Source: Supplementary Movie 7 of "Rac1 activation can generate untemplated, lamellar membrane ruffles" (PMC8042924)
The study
The authors combine lattice light-sheet microscopy, which gives fast 3D imaging, with photoactivatable Rac1 (PA-Rac1), a Rac1 switched on by 445 nm light, to study membrane protrusions on the upper (dorsal) surface of cultured human RPE1 cells.

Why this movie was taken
To look at microtubules together with the Rac1-driven protrusions. A live RPE1 cell expresses EB1-GFP (yellow), which marks the growing ends of microtubules, and mCherry-tagged PA-Rac1 (blue), which sits at the membrane and is used to see the protrusions. Photoactivation was wide-field and continuous; no label in the two frames supplied says when the light is on. It is a single 3D rendering in a box with a grid. The first frame shows only yellow in a tilted view; the last shows both colours from the side, so some apparent changes come from the display. The clock runs from 0:00 to 9:50 (read as min:s). Scale bar 10 µm.

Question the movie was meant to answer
Where are growing microtubule ends relative to the membrane protrusions while PA-Rac1 is photoactivated?

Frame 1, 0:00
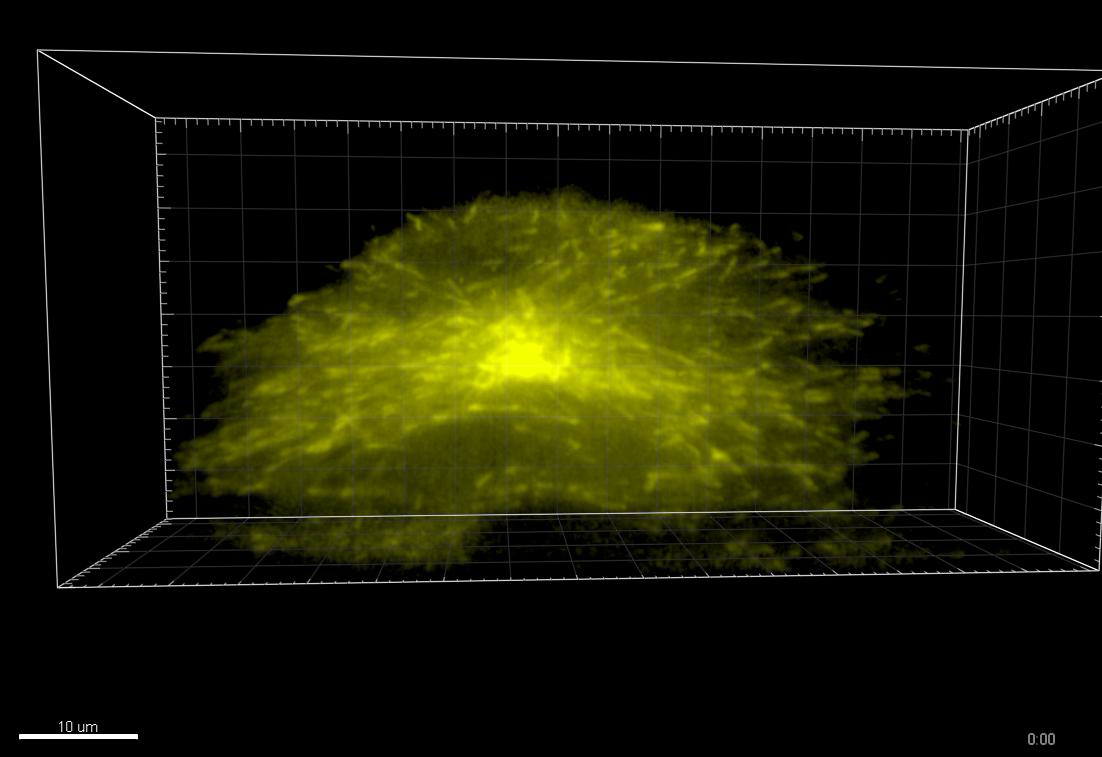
This RPE1 epithelial cell has an actively growing microtubule array organised around one centre. EB1-GFP binds the stabilising cap of newly added tubulin at growing plus ends and falls off as the lattice matures, so each short streak is a microtubule probably elongating now, while paused or shrinking ones go largely unseen. The streaks fan out from an intense focus, most likely the centrosome, where many microtubules start and EB1 also accumulates. Many lie along radial paths and some reach the cell margin, so growing ends already explore the periphery. The dim, smooth oval beside the focus is probably the nucleus, with comets skirting it; the diffuse haze elsewhere fits unbound EB1 in the cytoplasm.

The second player, PA-Rac1, is not displayed yet. Its light-sensitive LOV domain blocks Rac1's effector site until blue light releases it; Rac1 can then drive branched actin assembly through WAVE and Arp2/3, pushing the membrane into ruffles. In other cells 488 nm light also activates PA-Rac1 (PMC8203412), so exciting GFP may itself help switch it on. Other work links the two systems: in U2-OS cells, permanently active Rac1 brings microtubules into lamellipodia, where they run along the cell edge and grow more slowly, whereas control cells mostly lack them there (PMC3404095). The experiment asks whether growing ends enter dorsal protrusions or stay beneath them. This frame cannot yet show protrusions or Rac1's activation state; it gives only the starting layout of growing ends.

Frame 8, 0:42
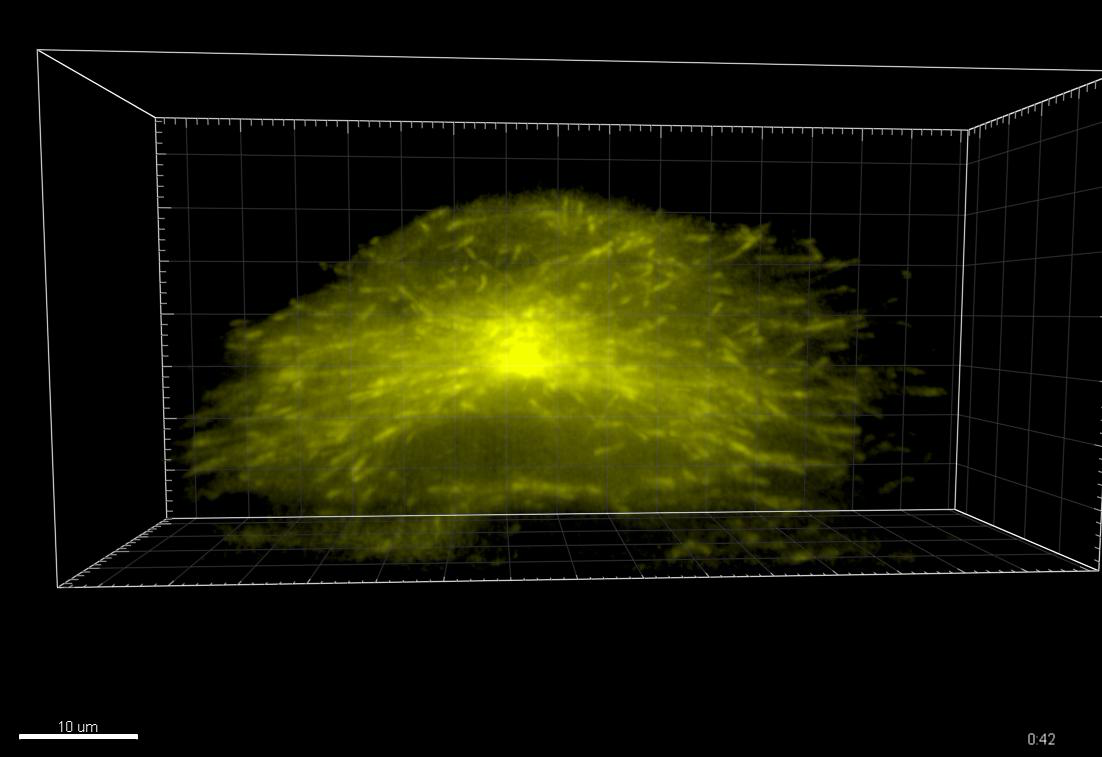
The microtubule array renews its growing ends while keeping its overall layout, which is the steady state expected from dynamic instability. Over 42 seconds nearly every EB1 comet away from the centre has been replaced or has moved, yet the bright focus, the radial fan and the dim, probably nuclear, region stay put. In other mammalian cells comets advance at roughly 0.2–0.3 µm/s, so an end could cover about 10 µm in this time; a streak here is therefore unlikely to be the same end seen at the start. Continued nucleation at the centre and rescue of shrinking microtubules probably keep the supply up.

Growing ends keep reaching the margin, and on one flank isolated comets lie beyond the hazy cell body, probably in lamella too thin to hold much visible unbound EB1. Near the far margin some comets run obliquely, perhaps on microtubules deflected along the cortex. The cell outline barely moves overall, so EB1 alone shows no clear Rac1 response.

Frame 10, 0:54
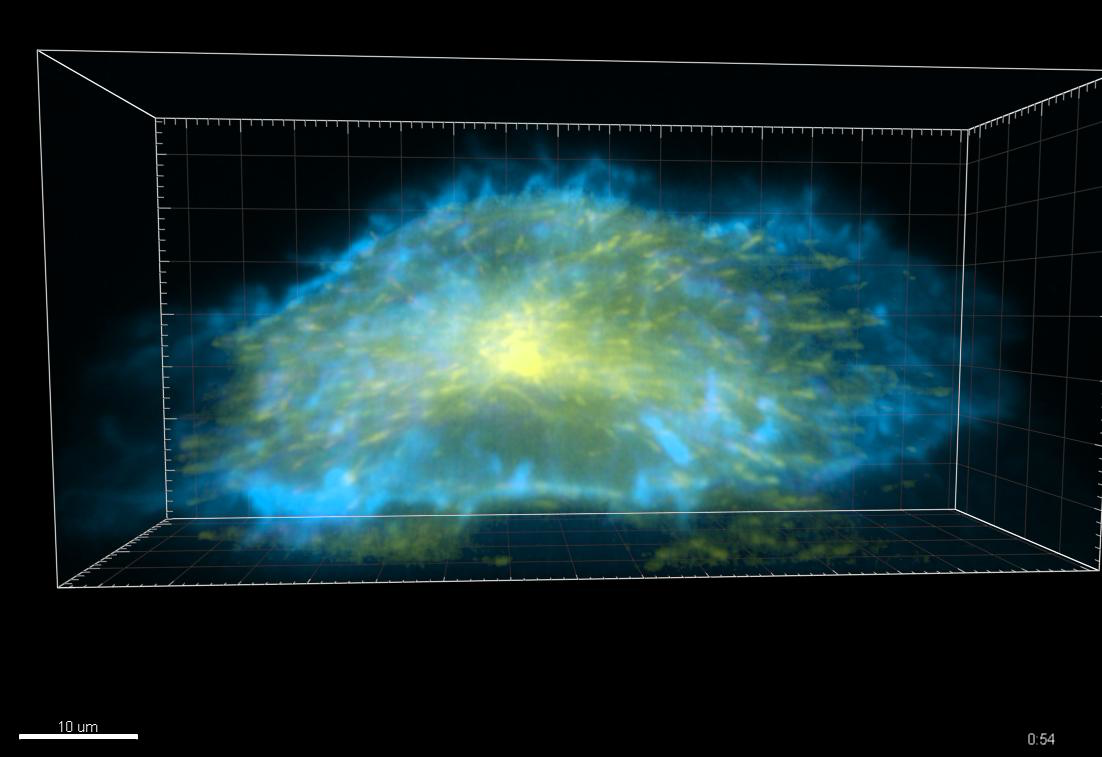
The cell's ruffled membrane extends past most of its growing microtubule ends. PA-Rac1 is displayed for the first time, so these ruffles may already have been present and their appearance is not evidence of a sudden response to light. PA-Rac1 outlines jagged folds a few micrometres beyond the EB1 haze, a blade-like fold near the probable nucleus and a broad, faint sheet on the flank. That sheet supports the lamella inferred earlier, but the "margin" I described was the edge of visible EB1, not of the cell.

EB1 comets fill the cell body and some enter the flank sheet, but few if any appear in the ruffle tips. Dense branched actin, probably built downstream of Rac1, could push the membrane while hindering microtubule entry; comets in thin folds could also be too dim to see, and overlap in projection hides depth. Brighter folds may simply contain more membrane, since mCherry reports PA-Rac1's location, not its activity.

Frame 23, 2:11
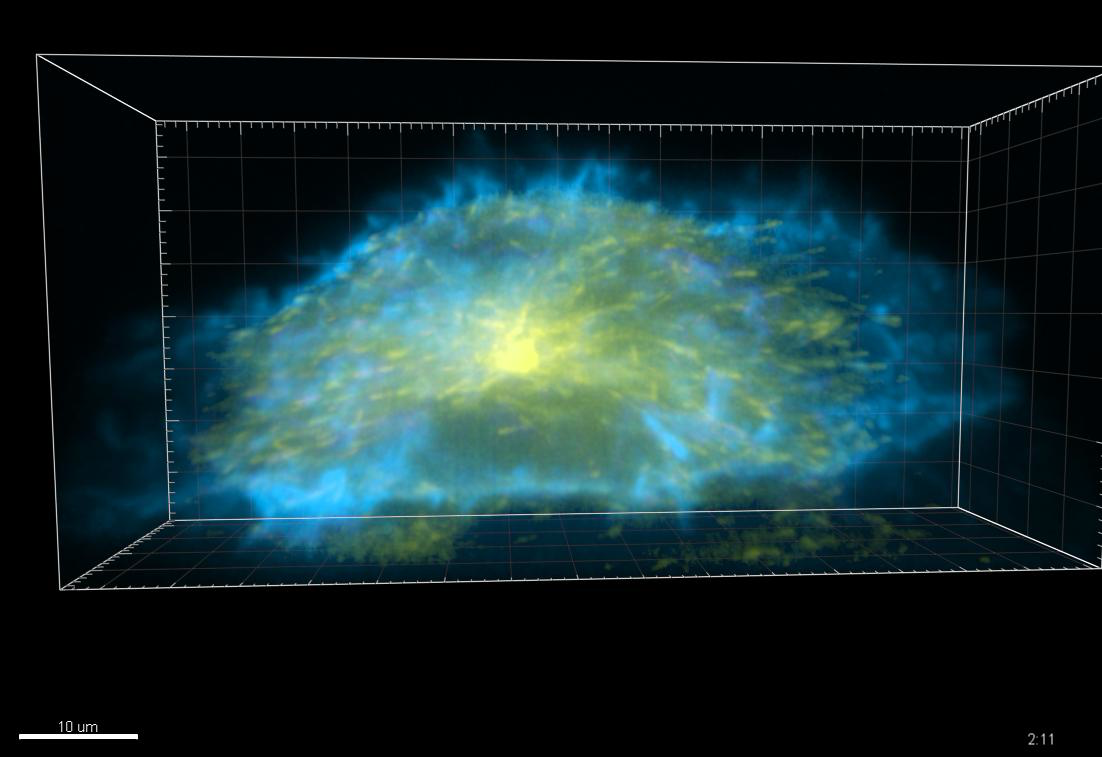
The cell keeps its microtubule tips and membrane folds in much the same relationship while both are remodelled, at different speeds. EB1 comets are replaced repeatedly within these 77 seconds, whereas the blade-like PA-Rac1 fold beside the nucleus stays in place and only narrows somewhat. The small folds along the near edge subside into a smoother band, and the upper fringe changes shape without a clear net advance. The membrane is therefore ruffling locally rather than spreading. Continued actin assembly balanced by disassembly and retraction could sustain this, but actin is not labelled.

Growing ends repeatedly reach the flank sheet as roughly parallel comets, yet most still stop short of its outer rim and of the ruffle tips. The persistence of this gap makes chance timing a less likely explanation, though dim comets in thin folds could still be missed. A few comets now cross the probable nucleus in projection, so my earlier "skirting" was too strict; they probably run above or below it.

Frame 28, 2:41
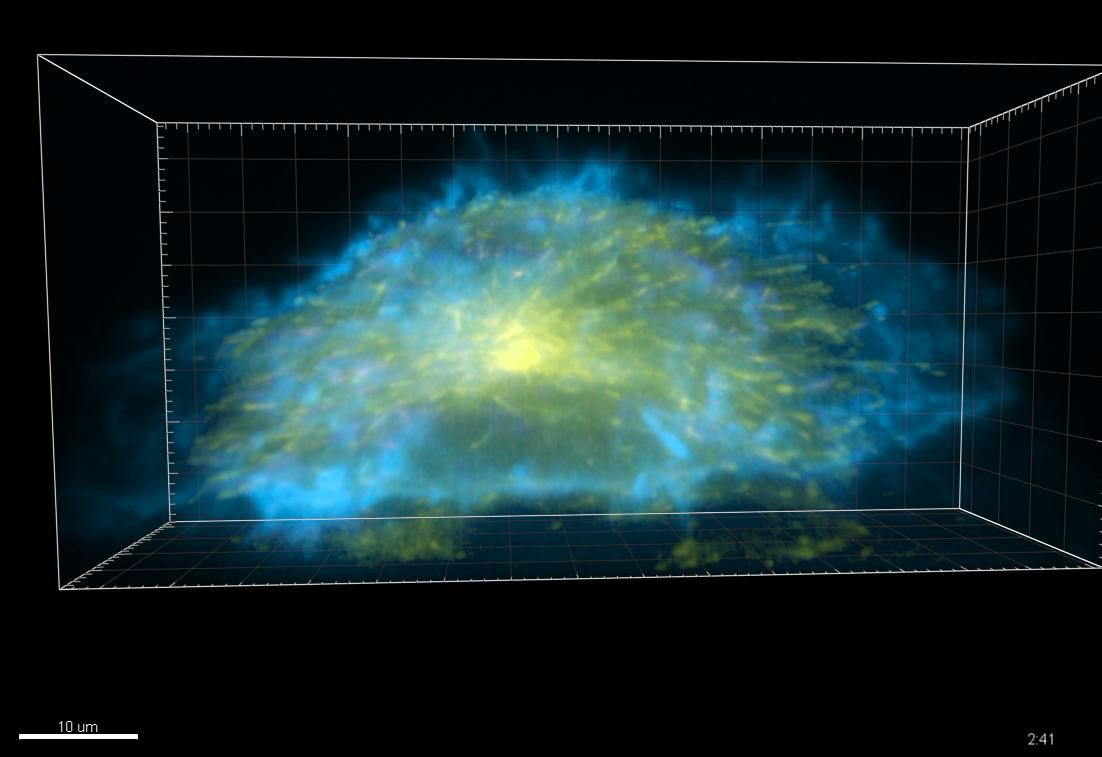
The cell holds its dorsal folds nearly still over these 30 seconds while its growing microtubule ends keep turning over around them. The blade-like PA-Rac1 fold beside the probable nucleus has now kept its place for well over a minute and a half, and only the shorter upright fold next to it softens slightly. Continuous photoactivation could sustain the blade by keeping actin assembly matched to disassembly, but a fold that needs little new actin would look the same, and Rac1 activity is not measured.

On the flank, EB1 comets still stream outward, roughly in parallel, and a few now lie some micrometres deeper in the thin sheet than the outermost ones seen at 2:11. The limit on microtubule growth there is therefore permeable: occasional ends probably grow further before pausing or shrinking. None clearly reaches the outer rim, and the upper ruffle tips remain without clear comets, so the mismatch persists. Because the membrane barely advances, these excursions do not visibly trigger protrusion.

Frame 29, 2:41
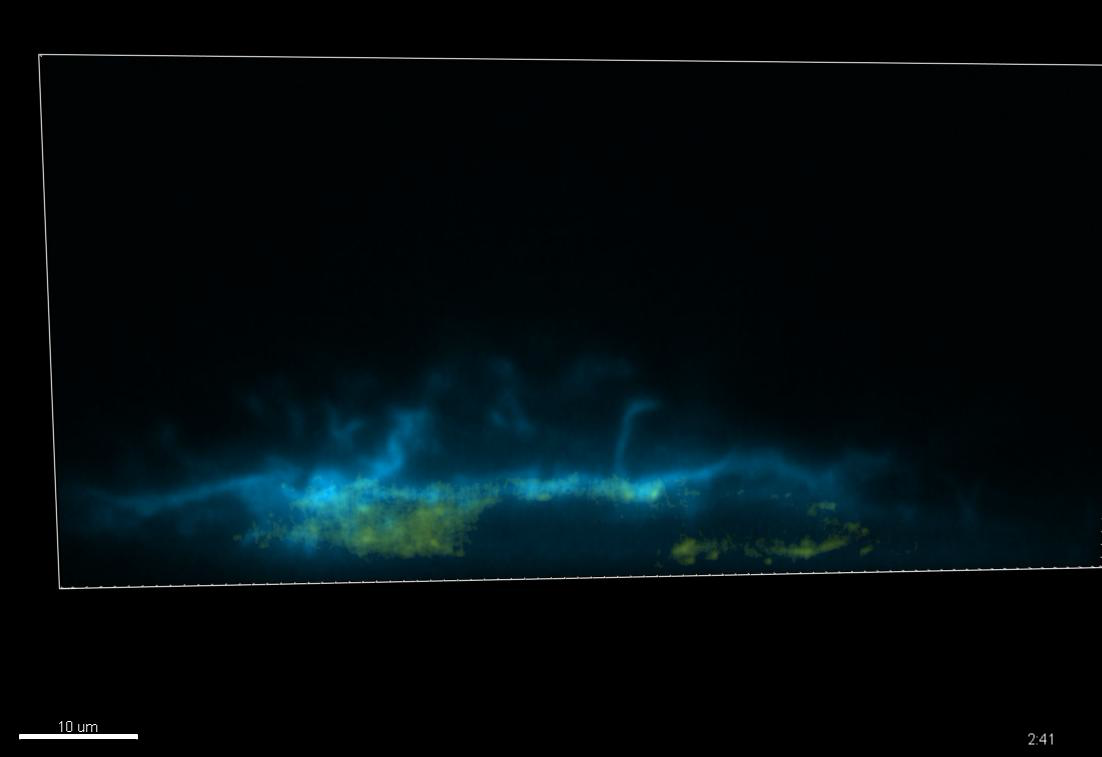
No time passes here: the clock stays at 2:41, and the view now looks like a thin section through the same cell, so the missing membrane and centrosomal focus did not disappear. In profile, the cell's dorsal membrane is a thin PA-Rac1 line that rises into narrow sheets roughly 5–6 µm tall. One stands nearly upright with a bent tip, as expected of a dorsal ruffle beginning to curl, though a single moment cannot show folding.

EB1 stays beneath or against the base of these sheets and is not visible in their shafts or tips. This strengthens the mismatch by removing much of the projection overlap, but faint or out-of-section ends could be missed. EB1 forms a thin layer under the dorsal membrane above an EB1-poor space, probably the nucleus, supporting growth over it; other ends lie near the cell's base. The "near edge" in my 2:11 note was probably a cut through the cell rather than its true margin.

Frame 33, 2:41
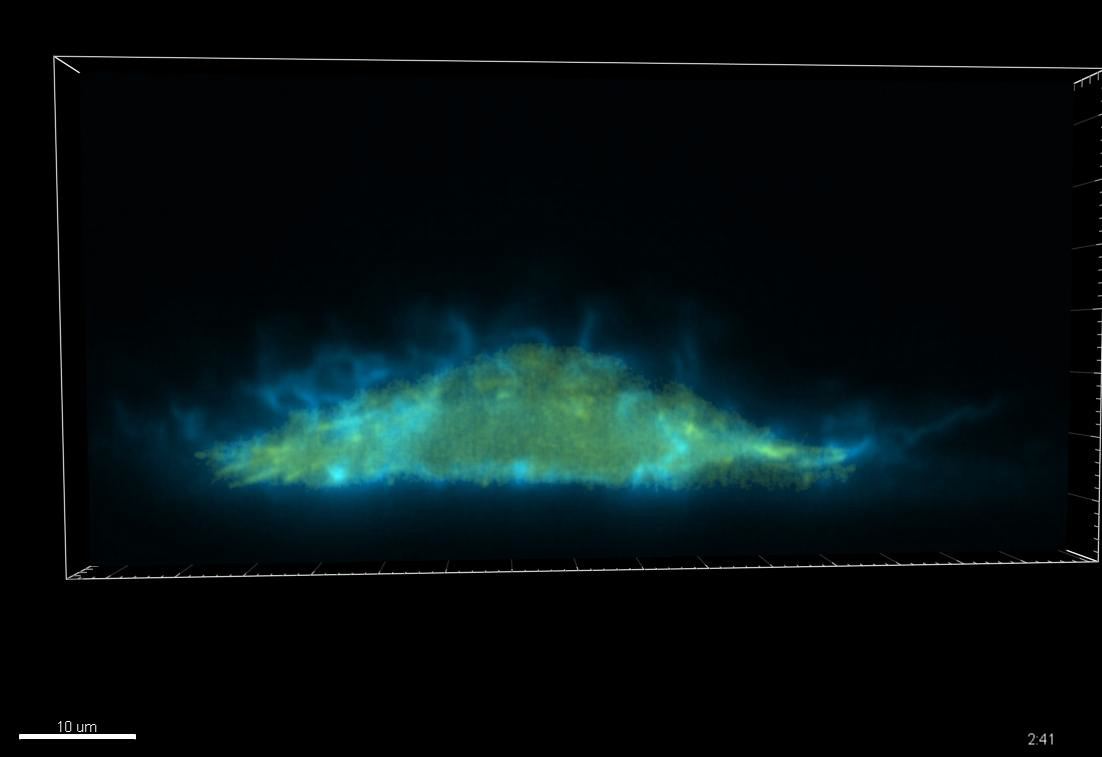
No cell time passes, so this is the same cell with more of its depth shown. The apparent swelling of the EB1 layer into a mound, and the loss of the curled sheet's full profile, are therefore not growth or collapse. The EB1-poor space, probably the nucleus, is now hidden behind EB1 signal, as expected if growing ends and unbound EB1 lie around and above it. The mound probably mixes true height with distance into the cell, so its height should not be read as cell thickness.

PA-Rac1 folds fringe much of the EB1 outline, so the ruffles in the section were not isolated. EB1 streaks point outward along both tapered flanks, yet a thin PA-Rac1 process on one flank runs roughly 12 µm past the last visible EB1. The mismatch thus seems widespread. Where the signals overlap on the cell body, superimposed depth prevents any claim that tips touch the membrane.

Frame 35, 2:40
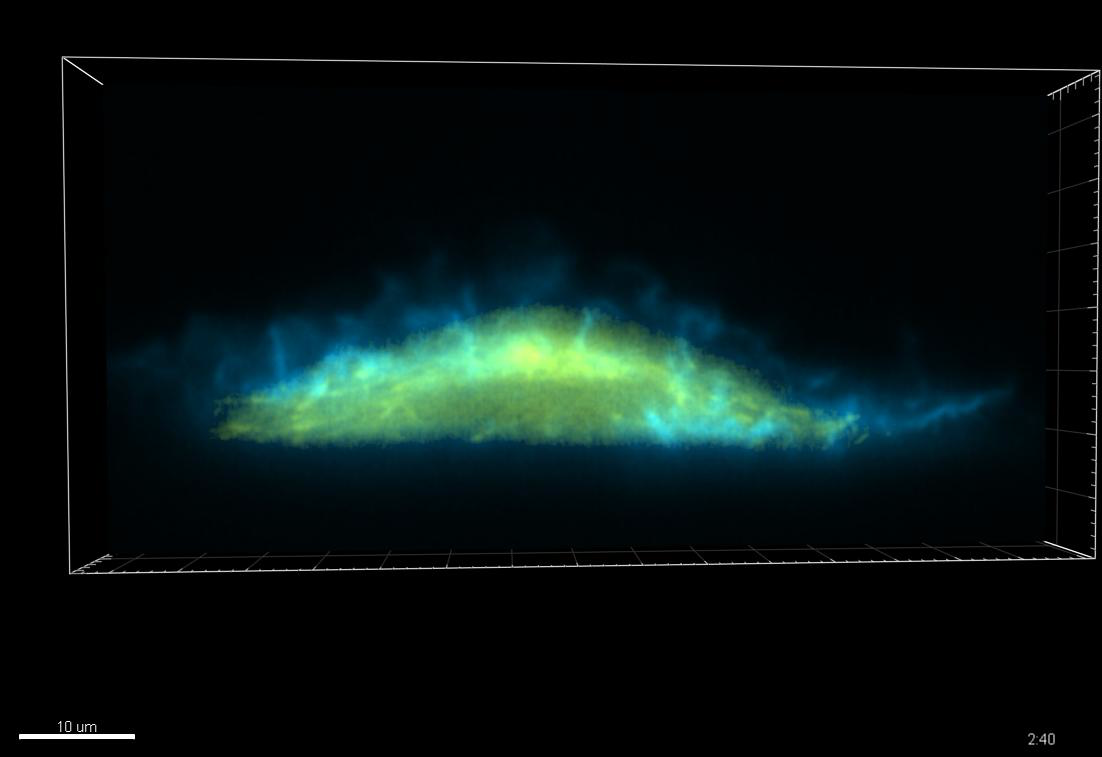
The cell has not measurably changed: the clock reads one second earlier, so the brighter EB1 signal and taller membrane fringe come from showing more of the cell's depth, not from a burst of microtubule growth or ruffling. What this adds is layout. The intense EB1 focus, probably the centrosome, returns within a bright arc capping the dim, probably nuclear, region. The microtubule-organising centre therefore lies above the nucleus, behind it, or both; this slightly tilted projection cannot tell which. EB1 signal spreads from the arc down both flanks, consistent with microtubules growing around the nucleus toward the periphery.

PA-Rac1 folds now rise along almost the whole dorsal outline, and their outer parts still lack clear EB1. On one flank, comets reach the base of the long membrane process but are not seen along it. This extends the mismatch across more of the cell, although a few dim comets could be missed. An upright fold crossing the EB1 arc shows overlap only, not entry of tips.

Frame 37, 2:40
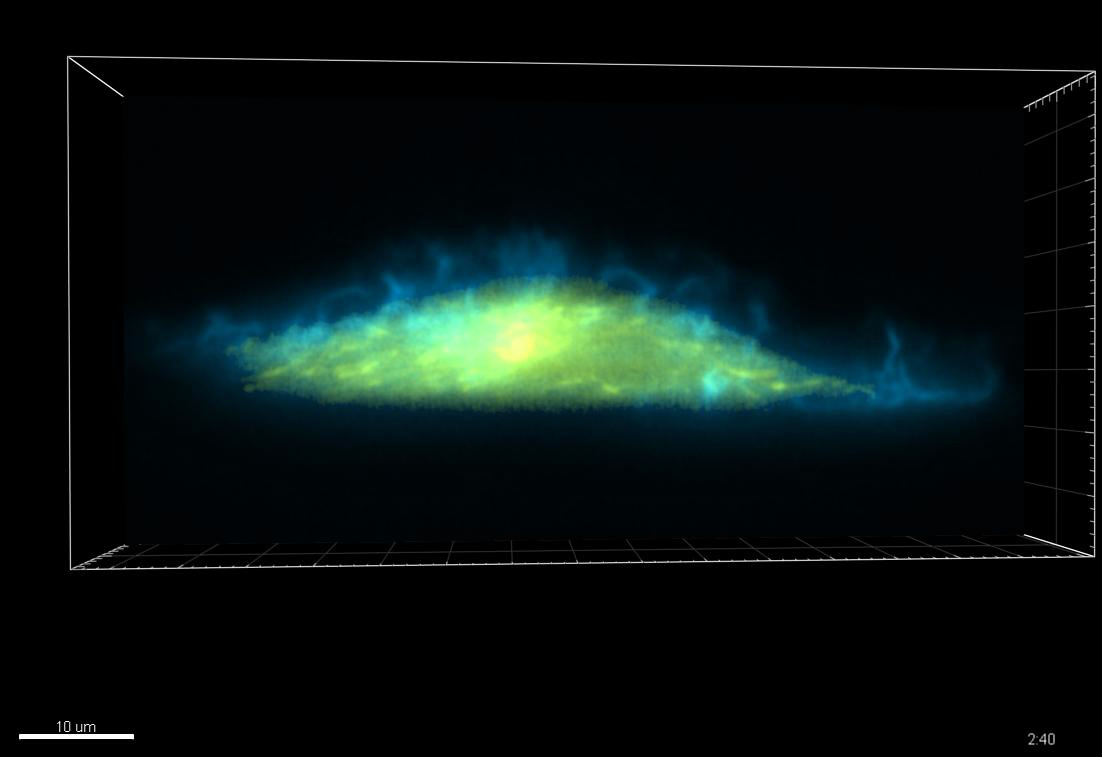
The cell is again at the same instant, so the folds have not moved and the centrosome has not descended; a different depth of the same cell is now displayed. The EB1 focus, probably the centrosome, now sits near mid-height, with a smoother, dimmer area to one side that may be the nucleus. Together with the opening view, this favours a centrosome beside the nucleus over one on top of it, so the "arc capping" in my last note was probably partly projection. Comets lie on both sides of the focus, as expected of an array spreading through the cell body.

On one flank, PA-Rac1 shows a low, thin sheet with an upright fold about 6 µm tall and an upturned end, so the "process" I described is probably part of a ruffled lamella. At the depth passed just before this one, EB1 spots lie about 2–3 µm beyond the main signal along its inner part, so growing ends do enter it. Here comets stop close to the fold's base, and none is visible within it or beyond. Microtubule ends may be hindered there by actin or limited space, though faint EB1 could be missed.

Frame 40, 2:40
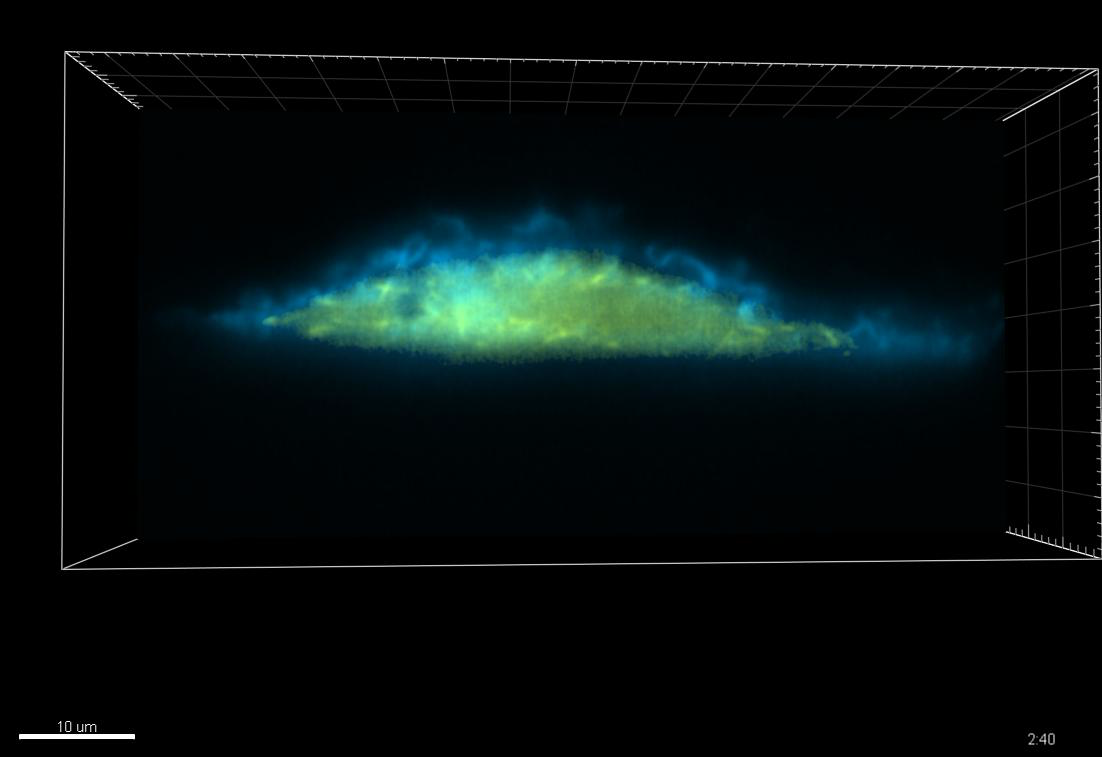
The cell is still at the same instant, so the EB1 focus has not dispersed; the view has moved deeper, past the probable centrosome. The smooth EB1-poor region borders the focus on one side before both fade, which further supports a nucleus lying beside the centrosome. Scattered comets at this depth show that growing ends also populate cytoplasm away from it.

A rounded EB1-poor pocket, roughly 2 µm across, lies under the ruffled dorsal surface. It could be a vacuole or a macropinosome, since ruffles in other cells can close around fluid, but no such uptake is seen here.

PA-Rac1 marks curled dorsal folds still without clear comets. On the flank, though, isolated EB1 spots lie a few micrometres beyond the upright fold, low in the thin sheet, so my last note's "none beyond" was too strict. Growing ends can probably pass beneath folds without rising into them.

